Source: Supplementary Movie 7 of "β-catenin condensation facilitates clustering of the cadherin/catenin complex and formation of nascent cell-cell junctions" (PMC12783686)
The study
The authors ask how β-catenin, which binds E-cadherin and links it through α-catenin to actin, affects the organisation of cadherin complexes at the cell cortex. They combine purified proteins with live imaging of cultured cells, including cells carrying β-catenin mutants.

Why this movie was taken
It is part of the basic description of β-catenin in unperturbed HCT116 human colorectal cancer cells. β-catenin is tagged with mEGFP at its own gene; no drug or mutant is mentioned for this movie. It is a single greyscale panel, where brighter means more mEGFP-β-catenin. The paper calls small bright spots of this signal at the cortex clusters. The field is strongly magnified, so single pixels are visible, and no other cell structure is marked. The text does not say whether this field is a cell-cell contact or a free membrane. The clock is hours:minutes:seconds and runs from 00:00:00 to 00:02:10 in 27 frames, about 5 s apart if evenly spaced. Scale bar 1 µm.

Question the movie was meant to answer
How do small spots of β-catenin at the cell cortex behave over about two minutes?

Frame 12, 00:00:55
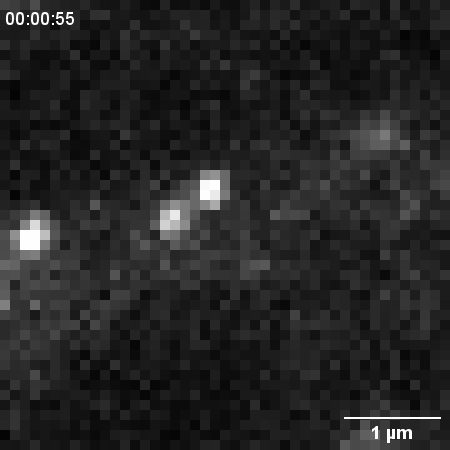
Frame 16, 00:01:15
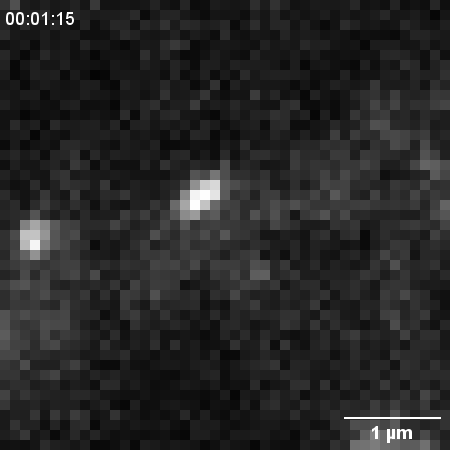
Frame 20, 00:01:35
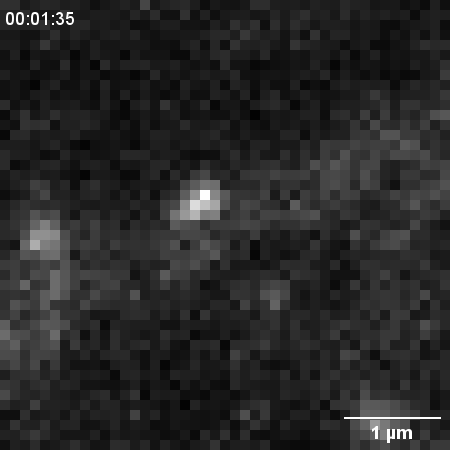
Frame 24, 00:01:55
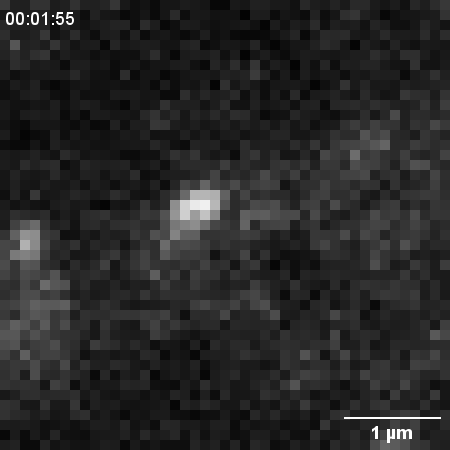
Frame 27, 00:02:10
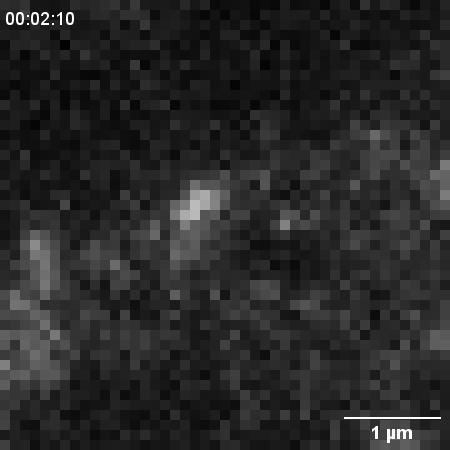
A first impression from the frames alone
Two β-catenin clusters join but stay elongated instead of rounding up. Frames: two spots about 0.5 µm apart close their gap between 55 and 75 s. They remain one undivided, elongated body to 130 s, with combined signal largely preserved by the earlier estimates. The body lengthens late and never becomes round. Knowledge: liquid droplets of this size normally round up quickly unless very viscous or held by an external constraint, and cadherin complexes are also held by cis/trans bonds and actin. Inference: the assembly may join through condensate-like contacts but be gel-like, membrane-confined or actin-tethered, so that its halves adhere without fully relaxing. Tight apposition of two clusters near the optical limit would look the same.

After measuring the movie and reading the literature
Two joined adhesion spots stay oblong
In one filmed event, two bright β-catenin spots at a contact between human cells close about half of the gap between them in some 20 seconds, then stop with their centres apparently about 0.25 µm apart and stay oblong for the last minute instead of becoming one round spot.

The decisive tests are missing: no mixing assay, no super-resolution, no second joining event in cells (0 of 3 other HCT116 movies opened). What follows concerns one event.

β-Catenin gathers with E-cadherin into bright sub-micron clusters where cells touch. The paper presents Movie 7 as two such clusters joining. The first reader noticed that the joined body stays oblong.

The core of the observation holds. For 50 s the two spots sit about 0.51-0.56 µm apart, neither measurably elongated. Between 55 and 70 s the gap falls from 489 to 249 nm. Then the approach stops: in 13 of 13 later frames the fitted spacing is 217-276 nm with no trend, and in 12 of 13 the long axis stays near the pair axis. Median aspect ratio is 1.65; the third spot measures 1.08-1.36 on another axis.

The evidence is not equally strong throughout. The third spot also fails a simple roundness test in 4 of 14 frames. Against that stricter mark the joined body is clearly non-round in 9 or 10 of 14 frames; frames 20-22 and 26 are not. Simulated round spots can give a false 250 nm gap in single frames. The case rests on the whole run.

Two details fail. The core does not lengthen late; a dim tail brightens. And the signal is some 18-27% lower by the end.

Whether this is one body is open. Two spots beat an ellipse in 8 of 14 frames and lose in 2, and a 400 nm rod fits like a 250 nm pair. A fused patch seen edge-on would need to be about 450-600 nm wide, more than such compact precursors should give, but this is not excluded.

The best reading, about 50%, is that the two clusters stick or partly merge and stall. It fits the paper's text that clusters at contacts are immobile while free-membrane ones exchange in seconds. Contact itself and its cause (gel-like interior, adhesion, actin) are untested. Purified droplets warn against over-reading shape: one of two pairs becomes round, the other stays oblong.

Fig. S2C and its legend report the event as fusion, and the 60 s panel shows the oblong body without comment. In review the authors disclaimed any statement on viscosity. I did not open the main figures as images. Arrested joining is known from simulations. What is left as new is a measurement: Movie 7 shows joining, but no relaxation to a round body within a minute.

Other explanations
1. Two separate clusters halted about 250 nm apart without touching, or partly overlapping by tilt in depth (about 32%). For: two spots beat one ellipse in 8 of 14 frames, lose in 2; no z data. Against: no gap visible, but none could be at this resolution; a flat plateau argues against continuous tilt. It also means no full fusion.
2. A fully fused membrane patch seen edge-on, which would look oblong even if liquid (about 10%). Against: aspect 1.65 needs a disc of about 450-600 nm; precursors with along/across ratio 1.04 suggest about 250 nm each (inference), giving about 350 nm fused and aspect 1.27-1.45. Not excluded if optical blur is narrower and patches larger.
3. Noise or fitting bias (about 3%). Against: simulations, third spot, constant axis. For: control also fails the round test in 4 of 14 frames, and single-frame false gaps reach 250 nm.
4. Endosome docking or fusion (about 5%). No vesicle marker; position at the contact line is only weak evidence against.
5. Dim membrane or cortex below the pair: explains the late tail, not the core elongation, which is also present in the 3.5 px window.

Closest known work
NEAREST OPENED: PMC12783686 (source): the same event, called fusion, and the proposal that contact clusters become immobile or solid. Left as new: only the measured failure to become round in this one event.
PMC8924231 (opened): simulations where tangent droplets fail to become one sphere when strong bonds form faster than fusion. Same: joined, not rounded. Differs: simulation, no membrane or cadherin.
PMC10611757 (opened): Tau arrests PSD condensates and membrane clusters. Differs: in the passages read, judged by FRAP in vitro, not by joining shape.
PMC9299298 (opened): model of cadherin clustering with cis bonds and actin; elongated clusters along actin. Differs: no joining of two clusters in the passages read.
PMC7946874 (abstract only): viscous repressor puncta with limited fusion because of DNA association, in living embryos.
PMC8811844 (abstract only): FUS condensates with arrested coalescence in vitro.
PMC11324514 (abstract only): ZO-1 surface layer elongating by wetting.

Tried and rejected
Noise or fit bias as sole cause: disfavoured by the run of frames, near-equal amplitudes and steady axis, though the third spot fails the round test in 4 of 14 frames and frames 20, 21, 22 and 26 of the joined body are no stronger than it.
Elongated precursors: rejected, ratio 1.04.
Fused patch edge-on: disfavoured, not excluded.
Late core lengthening: rejected, slope zero; dim tail instead.
Signal preservation to the end: rejected, about 18-27% lower by frames 25-27.
In vitro droplets as a liquid control: Movie 2 reaches green aspect 1.00-1.13 from about 28 s; Movie 1 stays at about 1.23-1.33 in green to 75 s, with clipping. This goes against treating roundness as a sure sign of liquid in this system.
Movie 8 cluster shapes: median aspect 1.7-1.9 before and after cytochalasin D; fits pick up the junction line and frames are 5 min apart, so uninformative on relaxation, but a warning that oblong shapes along contacts are common.

